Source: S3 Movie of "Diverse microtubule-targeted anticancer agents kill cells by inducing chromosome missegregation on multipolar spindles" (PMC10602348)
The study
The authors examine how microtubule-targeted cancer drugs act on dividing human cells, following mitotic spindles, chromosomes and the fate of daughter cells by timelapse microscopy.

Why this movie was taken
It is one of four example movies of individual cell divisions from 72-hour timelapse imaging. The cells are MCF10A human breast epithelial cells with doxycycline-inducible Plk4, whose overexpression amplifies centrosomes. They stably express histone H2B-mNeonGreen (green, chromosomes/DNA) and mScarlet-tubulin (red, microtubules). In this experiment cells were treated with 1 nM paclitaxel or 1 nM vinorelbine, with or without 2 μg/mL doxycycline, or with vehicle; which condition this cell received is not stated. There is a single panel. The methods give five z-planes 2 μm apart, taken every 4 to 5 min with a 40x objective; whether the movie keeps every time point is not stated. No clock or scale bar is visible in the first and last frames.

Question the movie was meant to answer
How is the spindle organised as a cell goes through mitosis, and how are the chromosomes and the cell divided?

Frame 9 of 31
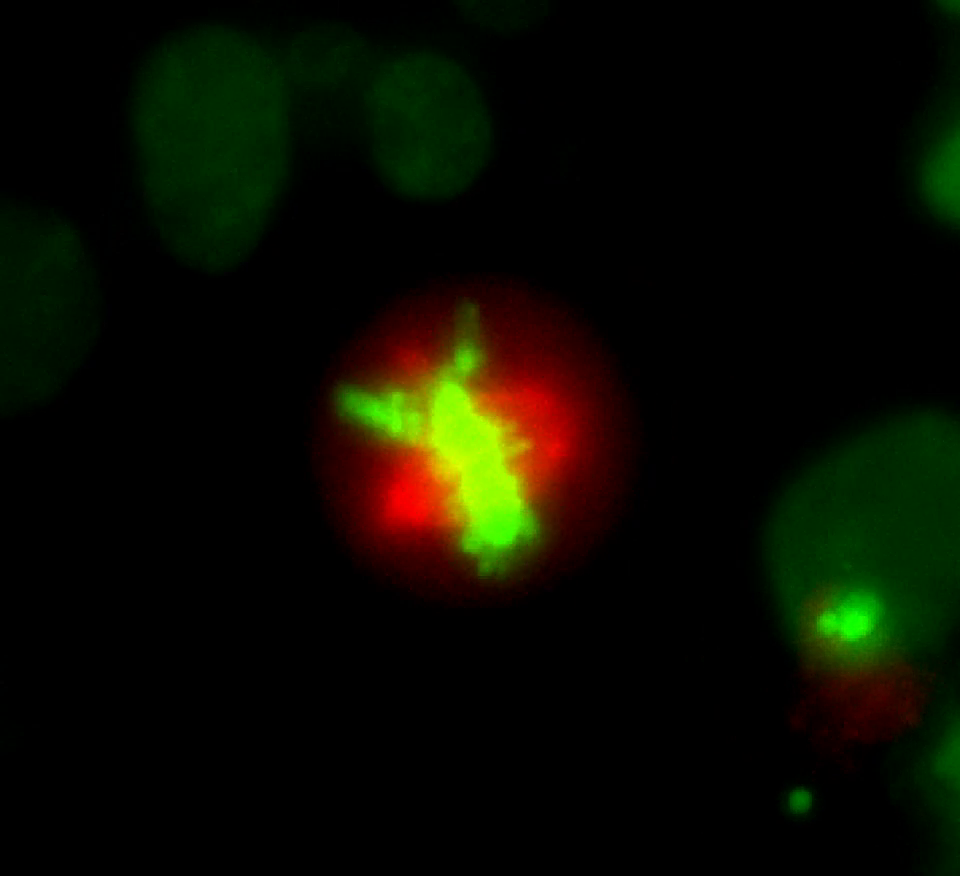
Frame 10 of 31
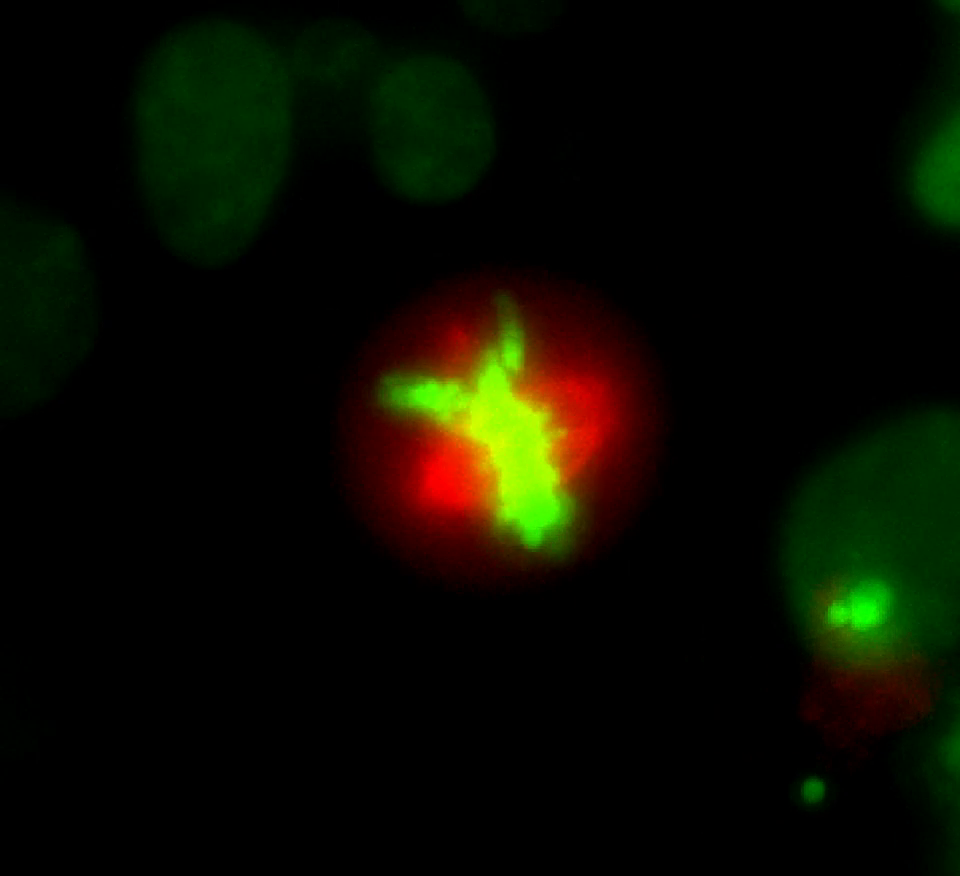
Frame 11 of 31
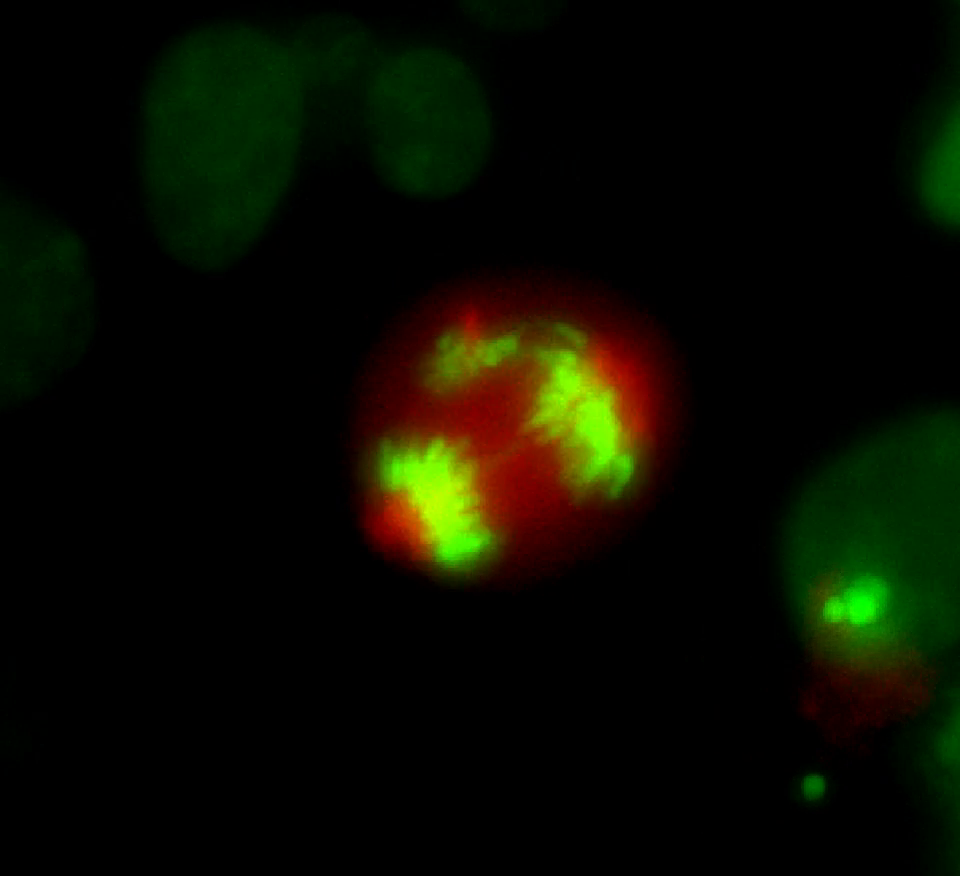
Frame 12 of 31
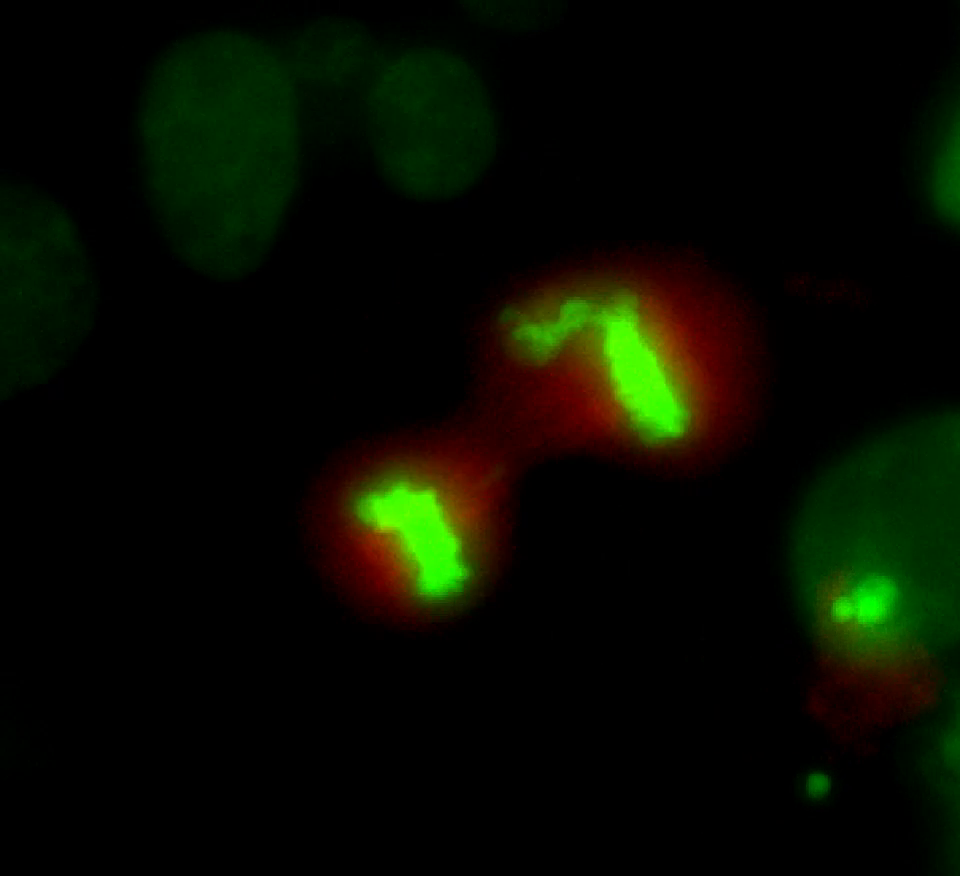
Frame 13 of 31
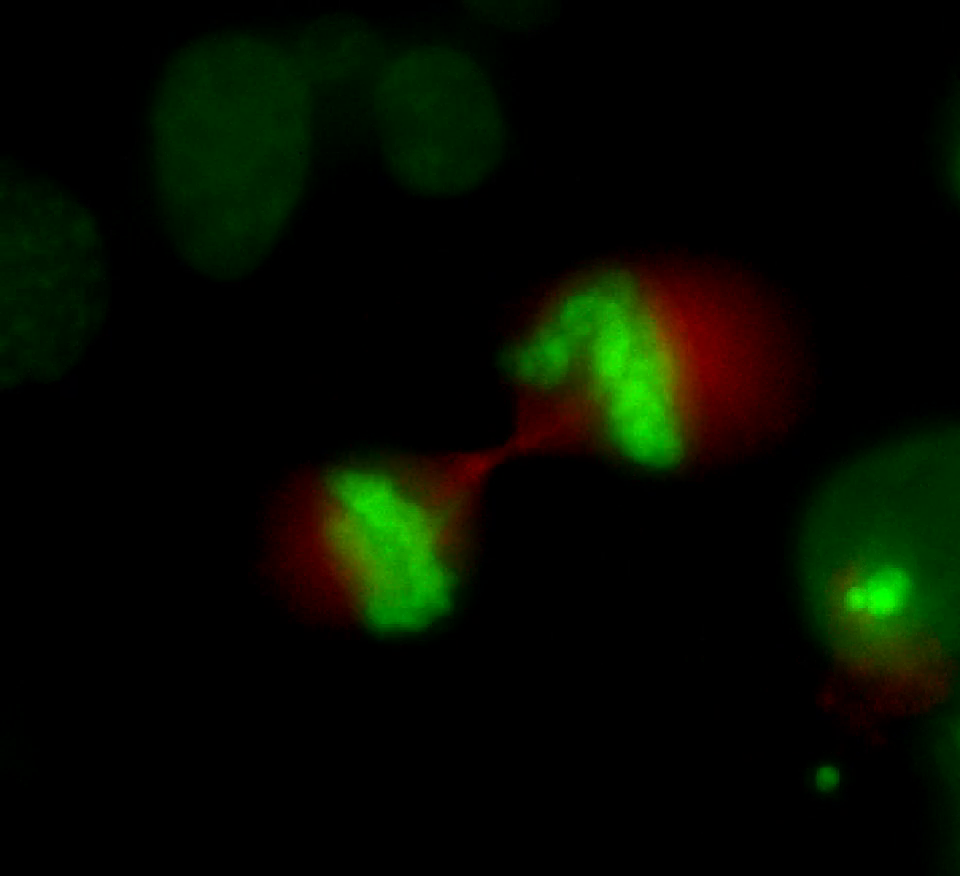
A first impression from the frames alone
The third chromosome set separates at anaphase, then is gathered back into the broad pole's set, and only one furrow forms. Seen: the Y-shaped plate splits into three masses at frame 11. By frame 12 the smallest mass is joined to the broad pole's mass by a continuous strand and lies closer to it, while the compact pole's set has moved far away. One furrow forms, and by frames 13-14 the two sets are a single hook. Known: extra poles are usually described as clustering before anaphase, and furrows need midzone signalling. Inference: poles may still cluster after cohesin is cut. Loss of sister cohesion in the thin arm would remove the tension holding those two poles apart, and unseparated arms or bridges could pull the sets together. Few chromosomes between the two sets could also leave the midzone too weak to furrow. This would be a late route from a three-pole spindle to two daughters, still with missegregation.

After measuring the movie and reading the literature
A three-way chromosome split ends in two cells
In one human cell the chromosomes start to be pulled three ways, but the smallest group appears still linked to a neighbouring group, comes closer to it in the images and ends up in the same daughter cell, an outcome the source paper already names, counts and illustrates with this very movie.

No cause can be tested here: the poles cannot be followed after frame 11, and there is no midzone marker or 3D data. What can be checked is the description, in one cell.

The cell enters anaphase with three poles. At frames 8-10 its chromosomes form a Y, with a weak pole between the two short arms. At frame 11 there are three sets; the one at the weak pole is small, about 9% of the DNA signal, and this is approximate because the brightest pixels are saturated.

The first reader said that the small set separated and was gathered back. In the 2D images it does come nearer to the broad set: 114, 94, 79 and 74 px over frames 11-14, then 83 and 87 px. The compact set moves away meanwhile. The contrast is imperfect. In S4, where three cells form, the sets move apart to frame 22 and then come 5-14% closer by frame 24. So only the size and early start of the approach, about 35%, set this cell apart, and that is one cell against one.

'Separates' is too strong. A ridge of chromatin signal already joins the small and broad sets at frame 11, brighter than the glow on both sides. It is dimmer than either set, and above threshold 80 the small set counts as separate, so overlap in projection remains possible.

One furrow is seen. The outline is convex at frame 11 and has one two-sided waist at frame 12. Small extra dips at frames 13-14 do not persist across thresholds. One daughter keeps a hooked nucleus to the end.

Three causes stay open: a chromatin link or weak midzone, late pole focusing, and projection with furrow squeezing. Loss of sister cohesion, the reader's proposal, cannot be judged because sister chromatids are not resolved.

The source paper already reports the outcome. It defines the 3+->3+->2 class, names this movie as the example and gives late focusing or partial cytokinesis failure as the routes. Fig 2D row 3 shows the event type, and Fig 5 links unequal tripolar partition with two daughters. The rebuttals say some spindles focus after anaphase onset, in a passage on Cal51 cells. Fig 3 and Fig 4 add the DNA measure and daughter DNA content. Earlier work reports pole coalescence before anaphase and frequent failed cytokinesis after multipolar segregation. What is left as new is a link and an approach measured in one cell, without a cause.

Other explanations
Probabilities are for main cause of the approach. 
1. Late focusing of the third pole (about 30%). For: sets approach; the authors say some cells focus in anaphase or telophase. Limit: the third tubulin focus is lost after frame 11, so neither shown nor excluded. 
2. Projection or rotation with furrow squeezing and nuclear re-formation (about 25%). For: 2D images from five z-planes; cell shape changes strongly between frames 11 and 12; a 5-14% late fall also occurs in S4. Against: here the fall is about 35%, starts at once and is progressive over three intervals. 
3. A second furrow that began and regressed between frames (about 5%, as a cause of the two-daughter outcome). For: minutes between frames, and small one-threshold outline deficits at frames 13-14. Against: none persists across thresholds. 
4. Loss of sister cohesion in the thin arm before anaphase, the reader's idea. Sister chromatids are not resolved; no evidence for or against. 
5. Editing or display artefact (below 2%). No repeated frame: lowest mean frame difference 0.55. Saturation affects the DNA shares, not the number of sets.

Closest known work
Nearest: PMC10602348 (source paper, opened). Same class and same movie; late focusing and partial cytokinesis failure both named; unequal partition linked with two daughters. Left over: a chromatin link and a 2D approach measured in one cell, with no cause shown. 
PMC2719800 (opened at keywords): spindle poles coalesce before anaphase; 40-67% of cells with multipolar segregation failed to complete cytokinesis. Differs: coalescence is before anaphase. 
PMC2289843 (opened at keywords): near-random segregation in multipolar mitoses; passages read do not describe rejoining after anaphase. 
PMC5575028 (opened at keywords): tripolar mitosis in human embryos; passages read concern three daughters. 
PMC13134724 (search abstract only, not opened): KIFC1 inhibition and multipolar anaphase.

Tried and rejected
Watershed partition after frame 11: third set's share jumped between 0.004 and 0.10, so replaced by hand-placed lines tested at plus and minus 15 px. Tubulin peak tracking: third focus not found after frame 11, broad pole splits into several peaks; no pole distance reported. First statement that all S4 distances simply grow: withdrawn after a tracked re-measure showed a late 5-14% fall. S4 at threshold 100 for frames 23-24: masses break up, not used. S2 edge neighbour: out of frame. A faint strand between broad and compact sets at frames 11-13: seen, not pursued.

